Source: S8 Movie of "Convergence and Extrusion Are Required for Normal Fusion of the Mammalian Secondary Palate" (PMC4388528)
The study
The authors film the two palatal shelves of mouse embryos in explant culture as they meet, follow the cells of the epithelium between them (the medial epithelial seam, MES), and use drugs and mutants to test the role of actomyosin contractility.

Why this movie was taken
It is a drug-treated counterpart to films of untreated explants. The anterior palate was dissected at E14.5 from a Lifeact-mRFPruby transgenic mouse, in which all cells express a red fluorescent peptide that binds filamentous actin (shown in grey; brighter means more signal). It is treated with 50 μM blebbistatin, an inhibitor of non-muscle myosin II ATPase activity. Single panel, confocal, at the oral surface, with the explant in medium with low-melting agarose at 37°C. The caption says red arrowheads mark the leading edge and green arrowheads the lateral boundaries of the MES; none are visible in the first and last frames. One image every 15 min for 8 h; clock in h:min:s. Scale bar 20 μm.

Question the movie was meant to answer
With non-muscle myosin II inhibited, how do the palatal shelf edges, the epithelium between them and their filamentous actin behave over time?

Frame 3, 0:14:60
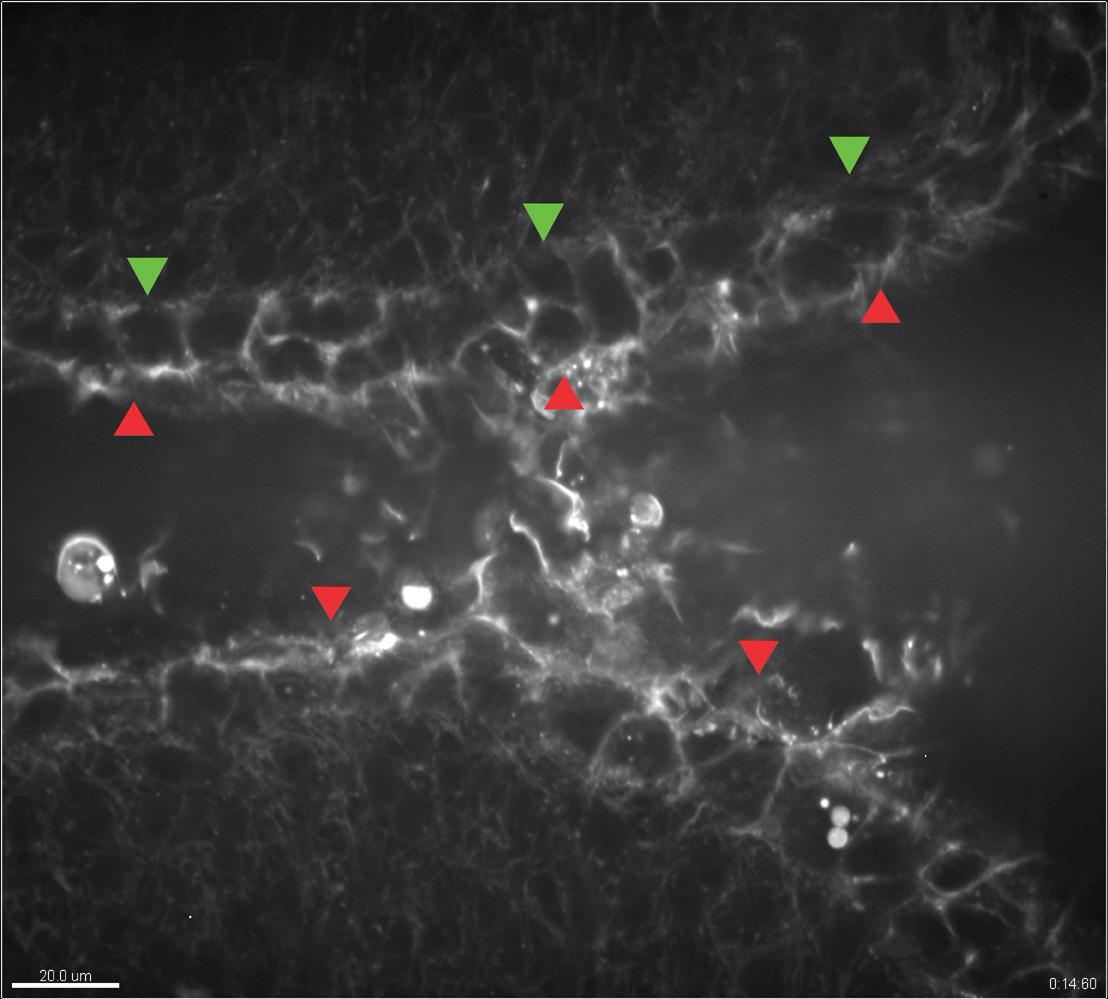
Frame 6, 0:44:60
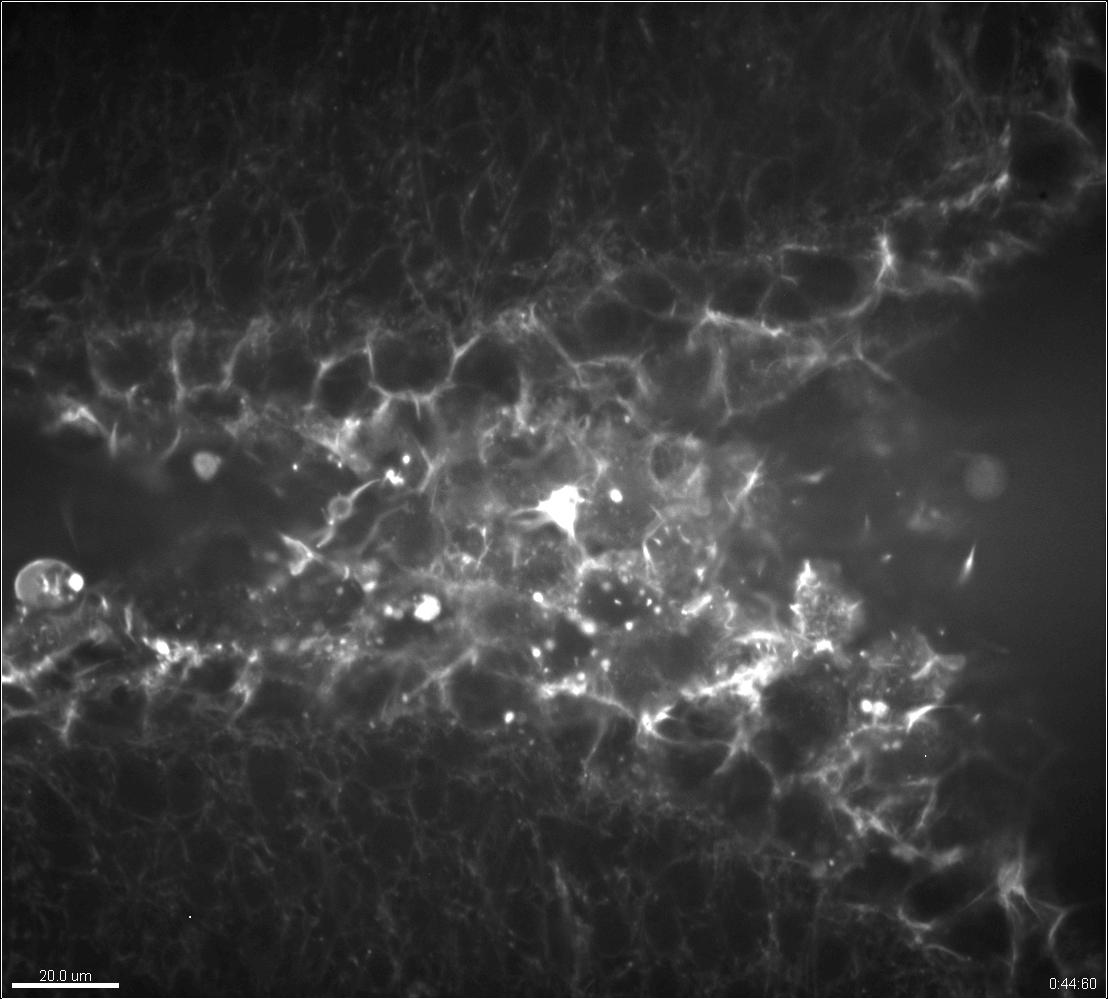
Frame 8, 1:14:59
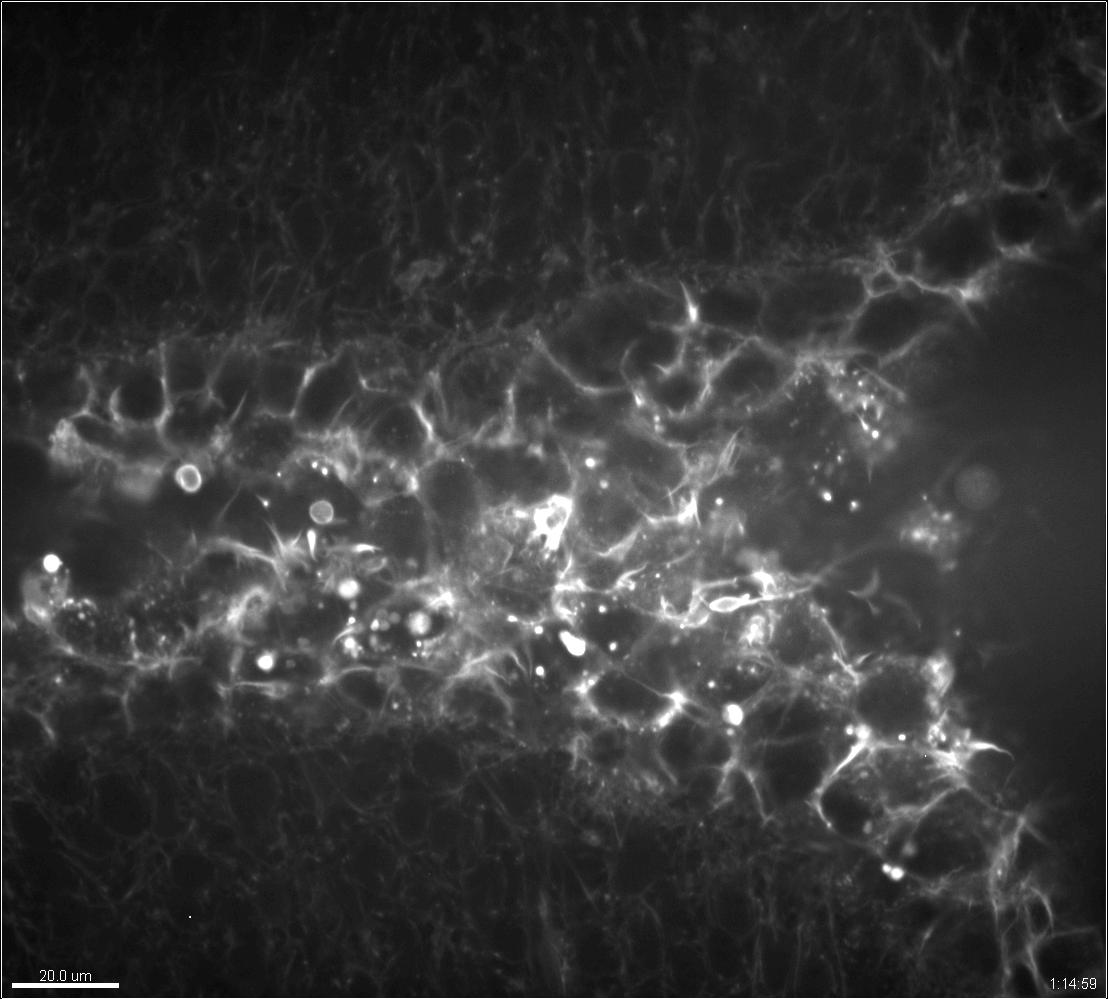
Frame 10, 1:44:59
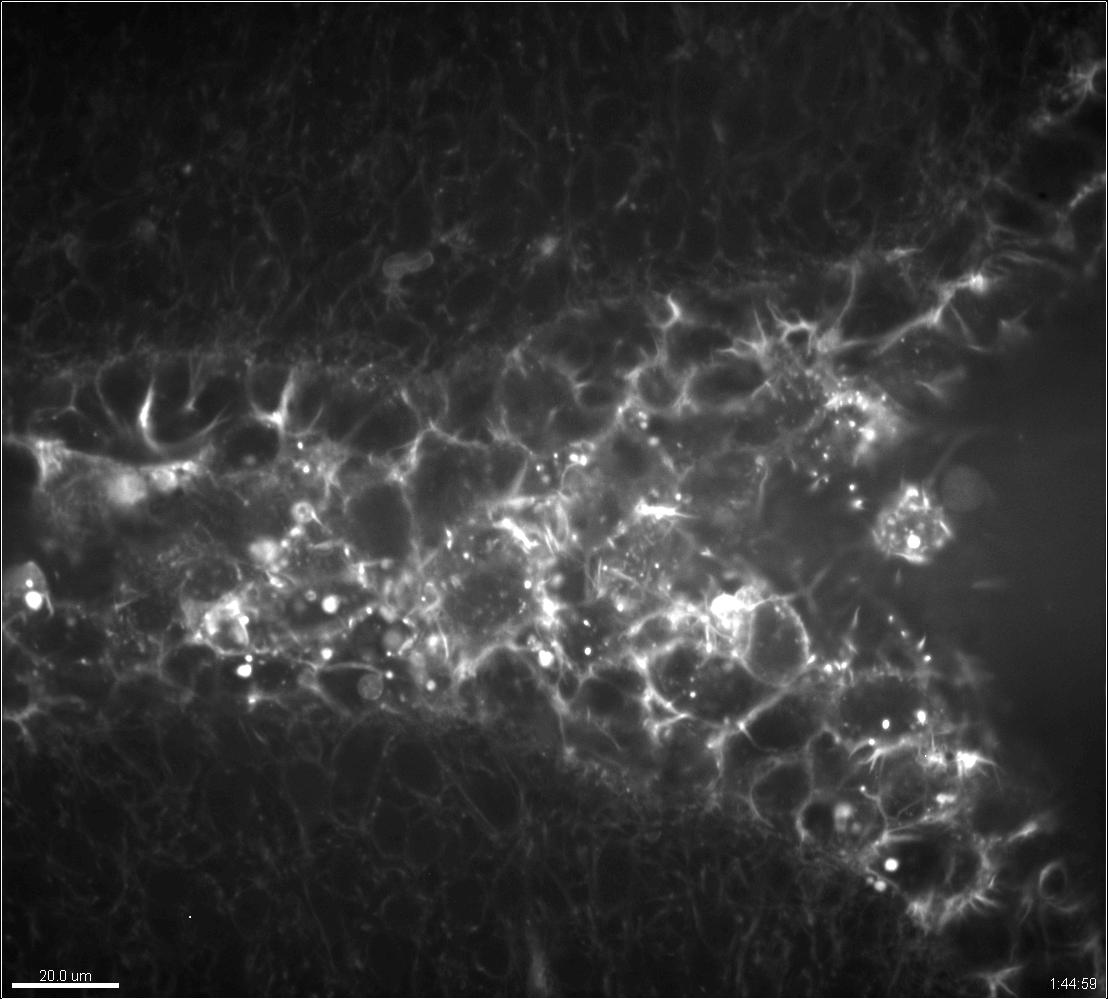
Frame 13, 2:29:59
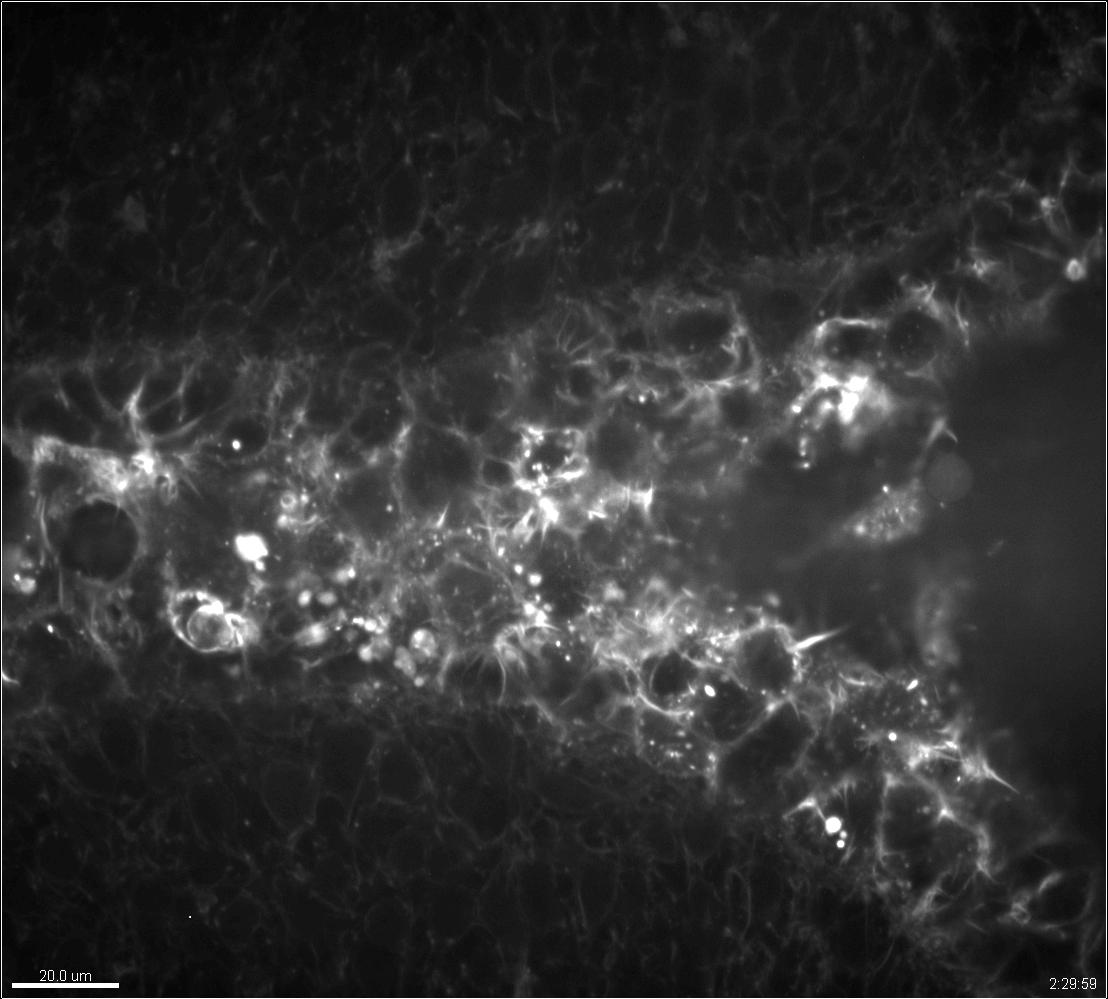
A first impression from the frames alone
The epithelial band narrows while the mesenchyme behind it moves apart. In the frames the mesenchymal borders beside the bridge come from about 80-85 μm to 45-60 μm apart. By the note measurements, the mesenchyme behind each border shifts outward by about 20 μm. Most late closing at the bridge margin comes from the lower border rising as a convex wedge. Narrowing under blebbistatin is therefore uncoupled from shelf approach. Inference: epithelial volume may be lost by cell death, mesenchyme may spread passively against a softened epithelium, or tissue may rise through the focal plane. A myosin-II-independent narrowing route would qualify a simple contractility model.

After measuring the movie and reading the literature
Palate halves drift apart while seam seems narrower
In one mouse palate explant with myosin blocked, the two palate halves really do move apart by about 5 µm per hour, but the seam between them looks narrower largely because deeper, narrower tissue moves up through the fixed imaging plane.

What is missing comes first: only one treated explant is available, the cause of the motion is untested, and depth replacement could be tested only between 5 and 0 µm.

Palatal fusion joins two shelves across an epithelial seam. The first reader saw that, with myosin II blocked, shelf mesenchyme moves outward while the seam narrows, and inferred that narrowing can proceed without myosin and without shelf approach.

The outward motion is seen clearly. The shelves move apart in 31 of 31 usable frame intervals, about 5 µm/h and 43 µm in total, with almost no strain along the seam. It appears at 5 µm (31 of 31) and 20 µm depth (30 of 30), but shared frame-to-frame jitter shows that all three movies are one explant. In control movies S6 and S10 the shelves near the seam part by more than 1 µm/h in only 3 of 41 and 1 of 31 intervals after the first hour. S7 and far S10 rows are poorly tracked and undecided.

The narrowing is largely a matter of depth. Tissue seen at 5 µm, mesenchyme included, arrives at 0 µm one to two hours or so later; the control does this too, faster. The seam is narrower deeper down, so a fixed plane samples ever narrower seam. In 94 matched windows the border creeps inward about 7 µm relative to its mesenchyme in the fixed plane, but 1.5-1.9 µm when the same tissue is followed between planes, at two thresholds. Against this, the loosest threshold gives 3.7 µm overall and, from 2 h, 6.4 against 6.7 µm; 39-60 of 94 windows keep more than 2 µm; and the followed band widens less than its mesenchyme separates from 2 h. Some true narrowing may therefore coexist.

So the observation stands. The reader's own alternative, tissue rising through the focal plane, is the best supported explanation for much of the narrowing, and a myosin-independent narrowing route is neither shown nor excluded. Whether the shelves part because tension across the seam is lost, or because a softened explant spreads in agarose, cannot be told here.

The paper reports a 'thinning and stretched' seam and reduced convergence under blebbistatin, not shelf separation, in the figures and passages opened (Figs 4, 5, 6, S2, S4). The nearest outside relative opened is neuropore widening under ROCK inhibition. What is new is modest: a measured separation in one explant, and a caution that fixed-plane seam width mixes convergence with vertical motion.

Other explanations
A. True narrowing of the seam without myosin II (cell loss, rearrangement) as the main cause: 0.25; as a minor contributor: 0.6. For: residual inward border shift of 1.5-3.7 µm per ~2 h, larger at the loosest threshold; debris visible. Against: most of the fixed-plane shift disappears at two of three thresholds; stretch across the seam is positive throughout.

B. Outward shift is only focal drift or vertical flow: 0.05. Against: the same tissue moves apart between planes; similar rates at three depths.

C. Settling or spreading of a softened explant in soft agarose as cause of the separation: 0.45. For: oral-side-down mounting; vertical passage also occurs in the control, faster (0.5 h for 5 µm, 32 of 36 windows at t=0). Against: control shelves do not separate near the seam (S6 3 of 41, S10 1 of 31 intervals >1 µm/h).

D. Loss of contractile tension lets the shelves pull apart: 0.4. Fits treated versus control, but one treated explant and a control that starts with a different gap. No tension was measured.

E. Scale artefact: under 0.03 (no matching stretch along the seam).

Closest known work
Nearest: PMC4388528 (source; passages and figures opened): same explant, thinning and stretched seam. Left as new: the measured shelf separation, its absence near the seam in the control, and the share of narrowing due to tissue passing through the plane.

PMC6633395 (passages opened): ROCK inhibition progressively widens the mouse posterior neuropore, with 8 h treatments, reduced tension and weaker cables. Similar: tissue edges move apart when contractility is reduced. Different: other organ, open neuropore, ROCK not myosin II; it cites that blebbistatin itself did not impair neuropore shortening.

PMC6562562 (passages opened): ROCK inhibitor disturbs outward epithelial migration in unpaired palatal shelves; no opposed shelf.

PMC9188751 (passages opened): actomyosin needed in epithelial trails; notes depth limits of the 2015 oral-side imaging.

PMC4510849 (abstract opening only).

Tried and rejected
Focal drift as sole cause of the outward shift: rejected. Magnification: rejected. My earlier statement that the followed band does not narrow at all: withdrawn, because a residual inward border shift remains and the loosest threshold from 2 h shows almost no reduction. Edge PIV rows clipped by the search window: discarded. Apparent control separation in S7 and late S10: mostly weak upper-shelf windows; with temporal-median subtraction it largely vanishes near the seam, but far rows stay unclear (>1 µm/h in 6 of 16, S10 and S7 near rows; 3 of 8, S7 far rows). Control jitter did not show S6, S7 and S10 to be one explant (r at most 0.34 with offsets), although S10 patches reappear in S6 in 32 of 36 windows. Whole-box S9-S8 matching: noise. 20->5 µm matching failed (2 of 40). First border script gave nothing, rewritten.

